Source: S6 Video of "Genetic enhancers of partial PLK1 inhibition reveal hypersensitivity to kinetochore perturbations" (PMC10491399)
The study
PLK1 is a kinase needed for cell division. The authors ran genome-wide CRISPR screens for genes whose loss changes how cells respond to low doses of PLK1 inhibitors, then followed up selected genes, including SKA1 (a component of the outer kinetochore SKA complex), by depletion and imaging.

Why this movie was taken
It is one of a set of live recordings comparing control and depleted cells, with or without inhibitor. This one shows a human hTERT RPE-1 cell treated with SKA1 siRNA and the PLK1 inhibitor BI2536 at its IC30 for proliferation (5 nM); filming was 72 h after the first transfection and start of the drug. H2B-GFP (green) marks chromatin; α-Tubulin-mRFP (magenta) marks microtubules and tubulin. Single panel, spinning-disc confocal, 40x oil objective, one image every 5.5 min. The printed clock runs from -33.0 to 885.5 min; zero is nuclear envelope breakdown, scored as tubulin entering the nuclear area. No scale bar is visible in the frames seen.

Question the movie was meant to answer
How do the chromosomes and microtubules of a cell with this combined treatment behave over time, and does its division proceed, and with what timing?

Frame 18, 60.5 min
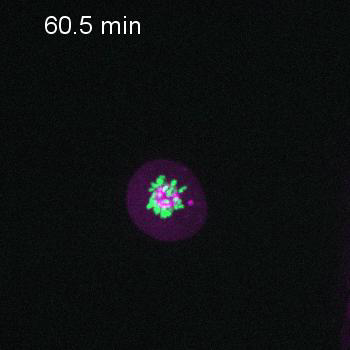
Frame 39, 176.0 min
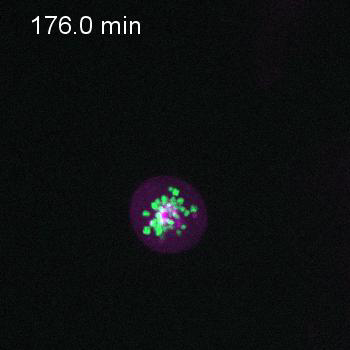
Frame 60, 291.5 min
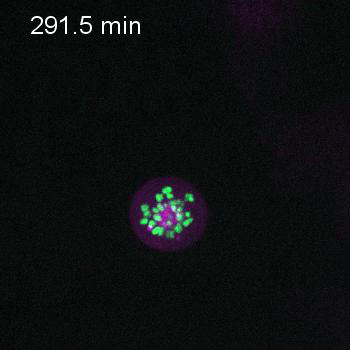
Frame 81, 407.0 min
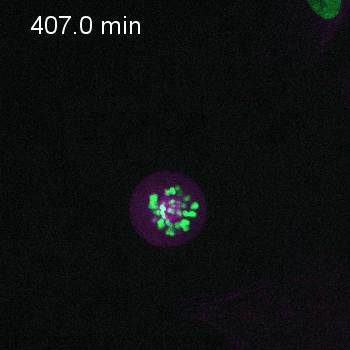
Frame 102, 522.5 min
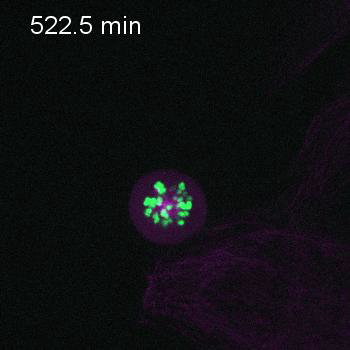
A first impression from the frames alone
A brief rough alignment is followed by an arrest of at least 14.8 h, with no slippage, death or second alignment. Seen: chromosomes form a ragged band across an elongated tubulin mass at about 22-55 min. They then scatter and stay condensed in a round, smooth cell until recording ends at 885.5 min. Established: arrested cells usually lose cyclin B slowly and eventually slip or die, and RPE-1 cells normally divide within about an hour. Inference: SKA1 loss plus partial PLK1 inhibition may mainly prevent alignment from being maintained rather than first formed. It may also keep checkpoint output strong enough that cyclin B falls very little. In companion recordings each single treatment reached anaphase, which suggests synergy, but only one cell per condition was seen.

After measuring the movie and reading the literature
Brief chromosome line-up, then a 14.8-hour block
In one filmed cell the chromosomes gathered for about half an hour into a loose crosswise band, then spread out and stayed condensed without dividing until filming ended almost 15 hours after the nucleus opened.

One human cell depleted of the kinetochore protein SKA1 and given a low dose of a PLK1 inhibitor enters mitosis, briefly gathers its chromosomes crosswise, scatters them and stays arrested to the end of the film. The description holds; its cause is untested, and no other film of this treatment exists.

After nuclear envelope breakdown the chromosomes form a rosette around central tubulin. From 22 to 55 min they lie crosswise to the tubulin mass in 7 of 7 frames, with spread along versus across of 0.61-0.75. From 60.5 min they open out and become separate bodies around a tubulin core. Only 2 of 151 later frames meet the criterion, and those are scatter by eye. A check that ignores the tubulin axis agrees: none of 145 later seven-frame windows is as narrow or as elongated. The cell stays rounded and condensed to 885.5 min.

How good the band was is undecided. Edge-on plates with either single treatment reach 0.35-0.44. But an untreated cell that divides also reads 0.61-0.66 when its plate appears tilted, and a visibly misaligned KIF18A-depleted cell passes the same criterion in 8 of 15 frames. The film therefore cannot separate a failure to keep a plate from a failure to build one. 'Mainly maintenance' is possible, not shown. Turning of the spindle may set the exact minute of loss, but does not explain the wider scatter. Cohesion fatigue is unlikely to start it: RPE1 scattering took about six hours in a published treatment, against one hour here. It could add to the later phase. Tubulin fades and is compressed, so late spindle shape is unreadable. Cyclin B was not imaged.

The source paper already carries most of this. Figure 4A prints this cell at 44 and 885.5 min; Figure 4B shows essentially no exits among 36-40 cells with both treatments, while most SKA1-only cells divide. Figure 3C shows that blocking MPS1 removes the arrest in the population. Two results caution against generalising: combined treatment did not significantly add to centromere dispersion (Fig 5), and Figure 6B shows treated cells that have left mitosis with many small nuclei, so 'no slippage' describes only this cell's filmed period. 

The sequence has a close precedent: nearly 80% of RPE1 cells under BI2536 align, then scatter, called metaphase collapse. Scattered RPE1 cells persist 10-25 h, so 14.8 h is ordinary. What remains new is one cell suggesting that SKA1 loss brings out this collapse at a nearly harmless dose. Scoring alignment gain and loss in the recorded cells would test it.

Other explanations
1. Never truly aligned: a prometaphase ring round a short spindle, elongated for a while. FOR: S3, visibly misaligned, gives the same ratios (8 of 15 frames); chromosomes overlie the tubulin mass. AGAINST: minor s.d. 7.3-7.8 px against at least 9.5 px in S3; tightest stretch of the film. About 30%. 
2. Turning of the spindle. FOR: in S1 and S2 healthy plates loosen to 0.61-0.73 by tilting; frames 18-22 form a disc whose s.d. is near the band's long axis. AGAINST as the whole story: separate bodies, wider spread, and no tight window in 145 later ones. About 10% as the whole explanation; likely affects exact ratios and the minute of loss. 
3. Cohesion fatigue. FOR: common after SKA loss, with long-lived scatter. AGAINST for the first loss: RPE1 scattering took 362 +/- 62 min after NEBD in another treatment, against about 60 min. About 5% for the first loss; a later contribution is plausible and untested, since H2B does not resolve chromatids. 
4. Collapse to one pole. FOR: rosette and central tubulin. Untestable late because tubulin is dim and compressed. It may coexist with any of the above. 
5. Light damage. AGAINST: 4 other filmed cells divide, and fixed cells show the arrest too.

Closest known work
Nearest: PMC6599003 (opened). RPE1 with BI2536: nearly 80% align, then scatter shortly after ('metaphase collapse'); it concludes maintenance rather than establishment fails. Same cell line, drug and order of events. Differs: no SKA1 loss, treated as PLK1 inactivation, attributed to centromere rupture. Left as new: the same order in one SKA1-depleted cell at a 5 nM dose that alone leaves mitosis nearly normal. 
PMC4821802 (opened): Ska depletion in HeLa delays alignment, gives metaphase arrest, often then cohesion fatigue and scatter; 40% of SKA1-depleted cells do not reach anaphase. No PLK1 inhibition. 
PMC3149067 (opened): scattered cells, RPE1 included, persist 10-25 h before exit or death, so 14.8 h is ordinary. 
PMC7803464 (opened): PLK1-astrin helps keep a plate, in HeLa. 
PMC13228555 (opened): SKA3 loss, alignment then fatigue in 75%. 
PMC3492190 (opened): cohesion fatigue re-engages the checkpoint. 
PMC10491399 (opened): the source.

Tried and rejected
My earlier claim that the band 'never forms properly' was dropped: S1, viewed late, shows a dividing control cell with the same ratios when tilted. S1 times in checks are 16.5 min too early (its NEBD is frame 3, not 6); frame numbers are used instead. The crosswise criterion is not specific to a plate (S3 passes 8 of 15 frames). Aspect alone was rejected: 1.54 at NEBD from nuclear shape, above 1.4 in 18 later frames. Blob counts were noisy and half-maximum tubulin aspect failed numerically in S3. Outline segmentation after about frame 106 merges with a neighbour. S4 tracking jumps to other nuclei after about frame 45, so later S4 was judged by eye. Cyclin B and checkpoint state cannot be read from these markers.

